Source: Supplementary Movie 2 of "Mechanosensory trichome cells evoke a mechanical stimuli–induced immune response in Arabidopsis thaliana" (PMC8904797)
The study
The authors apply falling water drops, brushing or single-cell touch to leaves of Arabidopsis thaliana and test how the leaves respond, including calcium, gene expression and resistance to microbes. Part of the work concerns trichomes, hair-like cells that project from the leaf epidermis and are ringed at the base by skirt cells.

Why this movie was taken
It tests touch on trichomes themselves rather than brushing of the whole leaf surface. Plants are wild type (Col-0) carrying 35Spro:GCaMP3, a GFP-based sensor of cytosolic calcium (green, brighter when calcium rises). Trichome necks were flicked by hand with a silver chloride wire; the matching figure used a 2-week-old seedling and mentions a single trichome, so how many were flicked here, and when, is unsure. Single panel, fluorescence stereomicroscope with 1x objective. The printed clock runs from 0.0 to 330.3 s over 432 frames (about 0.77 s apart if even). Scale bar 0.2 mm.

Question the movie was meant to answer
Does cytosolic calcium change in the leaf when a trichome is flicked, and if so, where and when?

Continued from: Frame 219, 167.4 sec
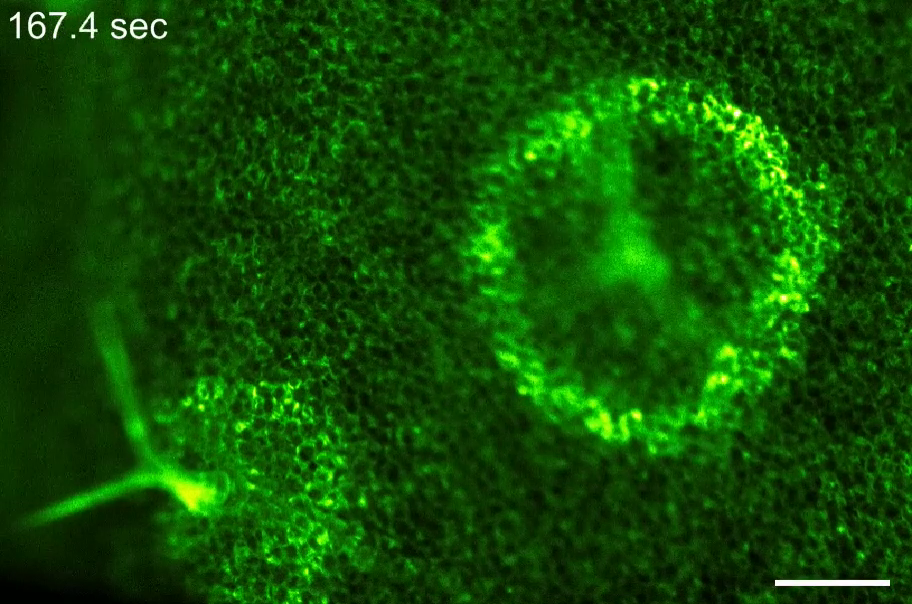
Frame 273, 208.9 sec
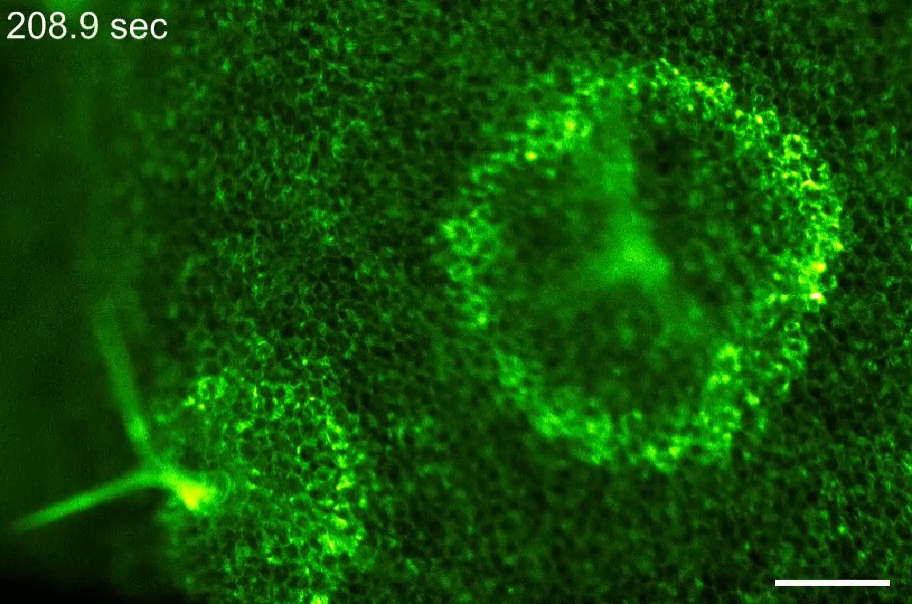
Leaf cells around the central trichome are still being recruited, but the wave is weaker and no longer one continuous front. The ring widens from about 0.63 to 0.68 mm, averaging roughly 0.6–0.7 µm/s, and its area grows at nearly the steady rate seen since about 50 s. That still suits a spreading, diluting signal without excluding relay.

The ring advances on every side. The margin-facing and lower edges gain about 0.7–1 µm/s, and the side facing away from the margin some 0.5–0.8 µm/s, partly as dim neighbours fill in around cells that lit early. That supports the idea that those were more sensitive cells or better-connected ones. The gap toward the margin widens as cells there recover.

Recovery also differs between cells: a cluster beside one trichome arm stays lit throughout, lagging behind the front, perhaps because its channels close later or its pumps clear calcium more slowly.

Around the marginal trichome, the rim advances some 30 µm into the blade. Its outward branch brightens to the tip while its inner part fades, completing a journey of roughly 0.15 mm in about two minutes, near 1.2 µm/s. The central trichome's junction stays nearly unchanged, so the ongoing spread around it does not need its calcium to rise again.

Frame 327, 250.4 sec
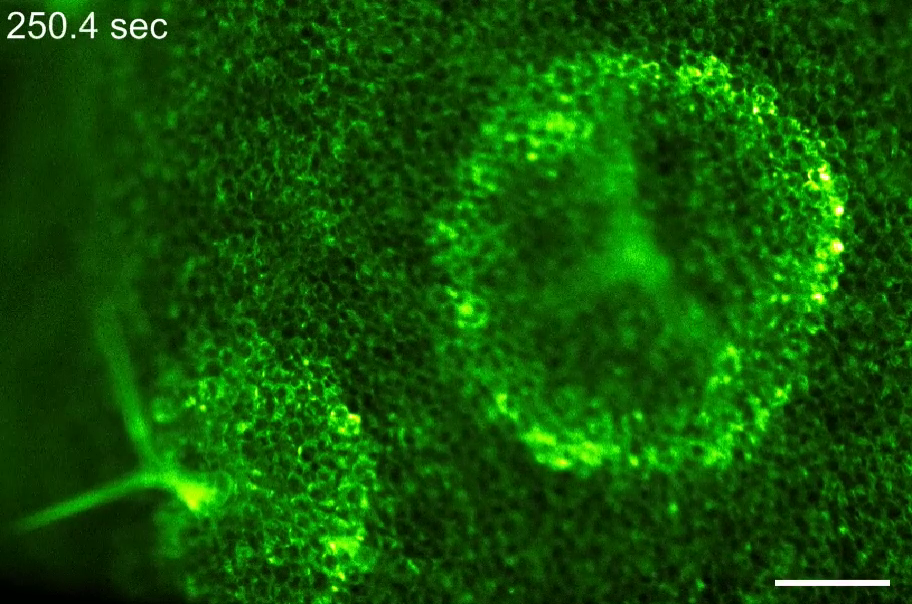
Leaf cells around the central trichome are still being recruited, though recovery behind the wave is now as plain as its advance. The ring widens from about 0.68 to 0.73 mm, so its front averages roughly 0.6 µm/s, close to the previous interval. The ringed area therefore still grows at a similar or only slightly lower rate, and neither a thinning pulse nor a weak relay is ruled out, as the ragged edge limits measurement.

On the lower side, cells that were lit recover while others slightly farther out brighten, so the response is still passing between cells. On the side facing away from the margin, only scattered single cells stay strongly lit. The slow-recovering cluster beside the trichome arm persists, slightly dimmer.

Around the marginal trichome, the rim creeps about 20 µm farther into the blade and more upper cells light weakly. The quiet strip between the two responses narrows to roughly 0.2 mm, but they have not merged. Its outward branch now dims along its whole length, so calcium there is probably recovering.

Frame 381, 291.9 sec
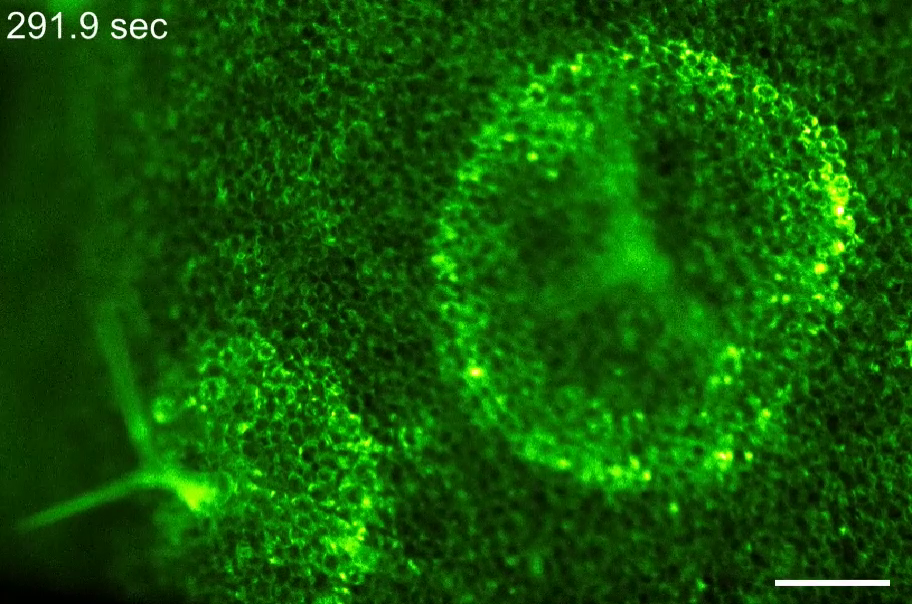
Leaf cells around the central trichome are still being recruited, at a slower pace. The ring widens from about 0.73 to 0.76 mm, its front averaging roughly 0.3–0.5 µm/s. On the lower side it advances slightly faster, near 0.5–0.6 µm/s: the bright cluster there fades from about 270 s as dimmer cells just outside light up.

The margin-facing limit hardly moves, yet cells there fill in, leaving a thin, more continuous rim. One cell rises sharply near 285 s while an earlier bright neighbour above it has recovered. Such staggered timing suggests that cells near threshold differ in sensitivity or in how much signal reaches them. Both a thinning pulse and a weak relay could produce this.

The slow-recovering cluster beside the trichome arm persists, and the interior stays quiet. Around the marginal trichome, the bright rim weakens, and from about 271 s a few cells light just beyond it, encroaching on the quiet strip without bridging it. From about 270 s another group brightens at the far edge of the field, some 70 µm or more beyond the central ring and separated from it by quiet cells. It may be the edge of a response coming from tissue out of view. Neither trichome visibly rises again.

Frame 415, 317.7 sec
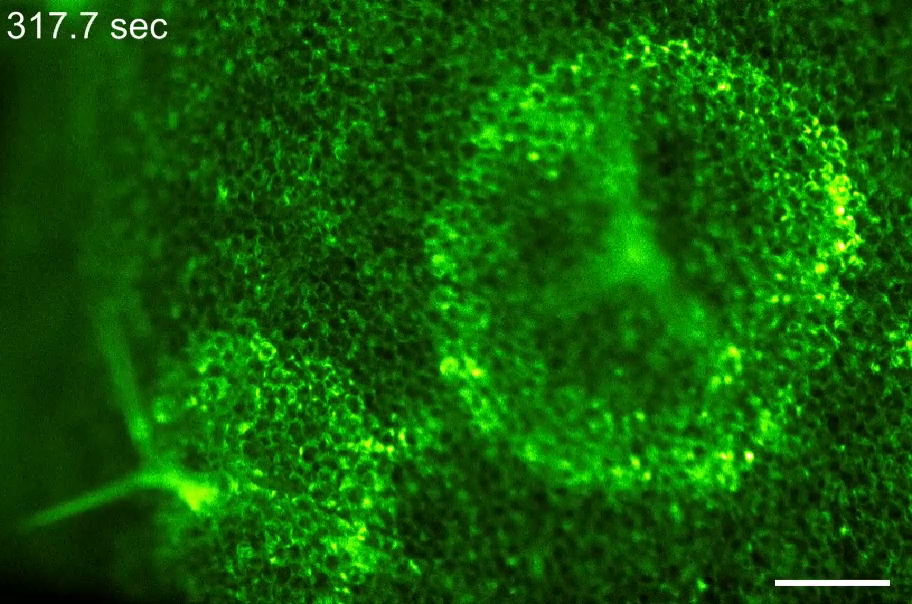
Leaf cells around the central trichome are still passing the calcium response outward almost five minutes after it began, but only slowly and locally. The ring grows from about 0.76 to 0.78 mm, its front averaging roughly 0.2–0.6 µm/s, little more than the ragged edge lets me resolve.

The handover is clearest at the margin-facing edge. The cell that rose near 285 s begins to dim, while a cell some 45 µm farther out brightens from about 300 s and is strongly lit by 318 s. Its neighbours stay weaker, so cells still seem to differ in sensitivity or in the signal reaching them. Along the lower side the bright cluster fades, with only patchy replacement. A weak relay or a dilute diffusing signal fits equally well.

Near the marginal trichome, the few cells just beyond the rim brighten further and now join it, reaching into the quiet strip without bridging it. On the opposite side of the central ring, the separate group at the edge of the field also keeps brightening, most strongly at the edge itself, which suits a response entering from tissue out of view. The ring's interior and the slow-recovering cluster hardly change, so the advance continues without visible renewed calcium near its source.

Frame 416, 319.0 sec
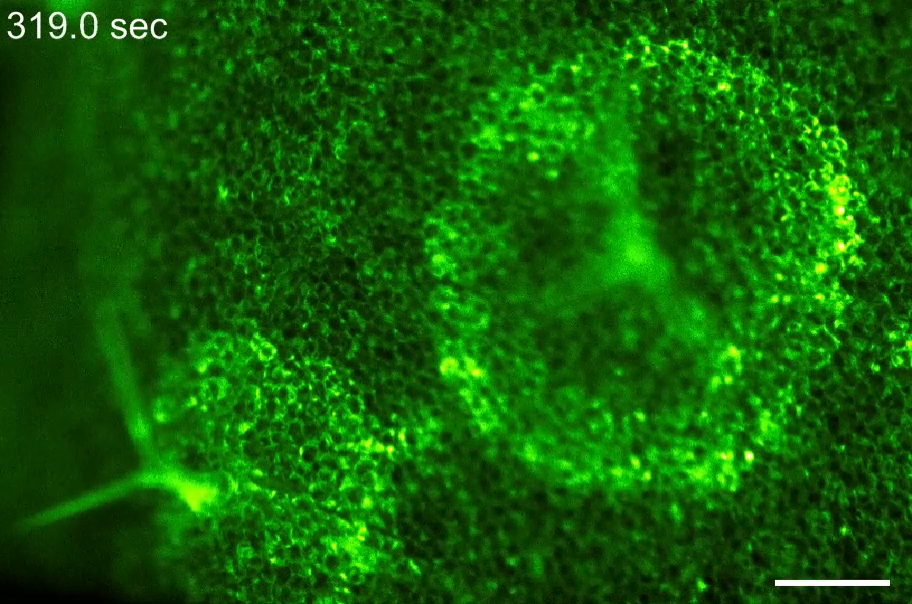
Leaf cells hold essentially the same calcium pattern over these 1.3 s. No new cell clearly lights or recovers around either trichome. The whole field, including the blurred leaf margin, brightens evenly by 2–3%, which is better read as an imaging step than as calcium. At the recent front speed of about 0.4 µm/s, the response would advance only about 0.5 µm, far less than one cell width, so this stillness does not show that the wave has stopped.

The strongly lit cell at the margin-facing edge and its dimming neighbour keep nearly the same brightness, as does the slow-recovering cluster beside the trichome arm. That persistence fits transients lasting about a minute or more this far out, with channel influx and pump clearance probably changing little over a second.

The central trichome stays in place to within half a micrometre, as do the cells beneath it, so there is no sign of a second touch. Neither it nor the cells inside the ring brighten beyond the even step.

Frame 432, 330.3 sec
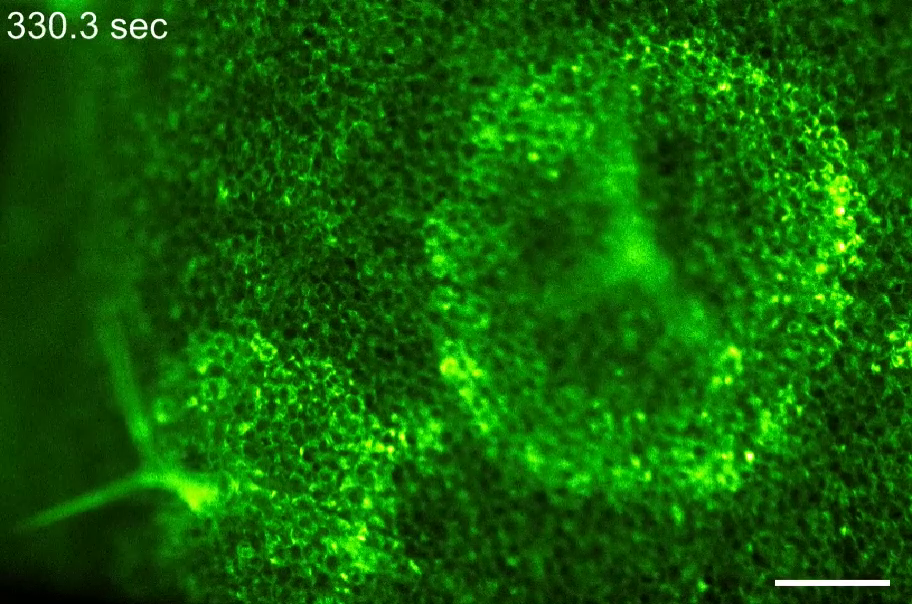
Leaf cells are still joining the response when the recording ends, about five minutes after it began, but only a few at a time. The clearest recruits lie at the inner tip of the marginal trichome's response, where two or three cells just beyond the rim brighten gradually over these 11 s. The quiet strip toward the central ring narrows there to roughly 50 µm, still unbridged. On the far side of the central ring, the separate group at the edge of the field brightens and spreads inward a little. The ring itself barely grows. At its margin-facing edge, the strongly lit cell stays bright and cells beside it brighten slightly.

Neither trichome nor the ring's interior clearly rises again. Overall, calcium rose in the trichomes and the cells around their bases as an opaque bar, probably the wire, swept across, then spread as slowing local waves with recovery behind, while a slower signal travelled out along one branch of the marginal trichome. Because the bar crossed both trichomes and dragged the blade, this movie alone cannot attribute each wave to a single clean flick, or separate diffusion from relay.

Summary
Leaf cells keep cytosolic calcium low by pumping it out, so a local stimulus that opens channels stands out. The leaf stayed at rest through a small nudge at 17 s and a drag of some 0.6 mm from about 22 s. An opaque straight bar, probably the wire, then swept across. The central trichome was unlit at 25.9 s and several times brighter at 27.2 s, when cells at the marginal trichome's base were lit too.

Around the central trichome, a disc about 0.28 mm across at 39.7 s became a ring, reaching 0.50 mm at 99.4 s, 0.73 mm at 250.4 s and about 0.78 mm near the end. Its front slowed from 4–6 µm/s to below about 0.6 µm/s. Cells behind it recovered most of the way, presumably by channel closure and pumping. Transients lasted about 25 s near the base and about a minute farther out. A smaller, less regular spread developed around the marginal trichome; the two came within about 50 µm without visibly merging.

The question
The movie answers this largely. Calcium rises in both trichomes and cells at their bases by 27.2 s, then spreads as local, expanding waves (39.7, 99.4 and 250.4 s), with recruitment continuing at 330.3 s. A few cells at the far edge of the field also flashed at 28.4 s and faded without a visible wave. The rest of the blade only brightened slowly and evenly, with no front, although it too was dragged. That favours trichomes and their bases as starting points. In the paper's companion movies, brushed wild-type leaves form such rings, while a brushed trichomeless gl1 leaf shows brief spots without expanding rings.

That a flick caused the rise is strongly suggested by the bar's passage, but neck bending is not seen. Whether trichome, skirt cells or directly strained neighbours responded first is unresolved here; in the companion side view the base brightens first and most.

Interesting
First, from about 60 s to beyond 200 s the ringed area grew almost steadily while the cells reached peaked ever lower and recovered more slowly. This fits a finite pulse of diffusing signal, perhaps glutamate, which spreads with touch waves in Arabidopsis [PMC9586480], but a weakening relay fits too. I am fairly sure of the slowing and unsure of its cause. Glutamate-receptor mutants, an extracellular glutamate sensor, or calcium-channel block ahead of the front could separate them.

Second, cells inside the ring showed no clear second rise, yet some near the marginal base that flashed at 28 s and faded lit again when the slower spread reached them. Refractoriness may therefore depend on how a cell was first excited, or signal inside the ring may have been cleared. Repeat flicks at different delays, or local glutamate inside the ring, would test this.

Third, within the marginal trichome a signal moved out along one branch, about 0.15 mm in two minutes from roughly 55 s, long after the base lit. I am sure of the movement, less sure that it is calcium rather than sensor-bearing cytoplasm. A ratiometric sensor would tell, and would also test why a cluster beside a trichome arm recovered so slowly.

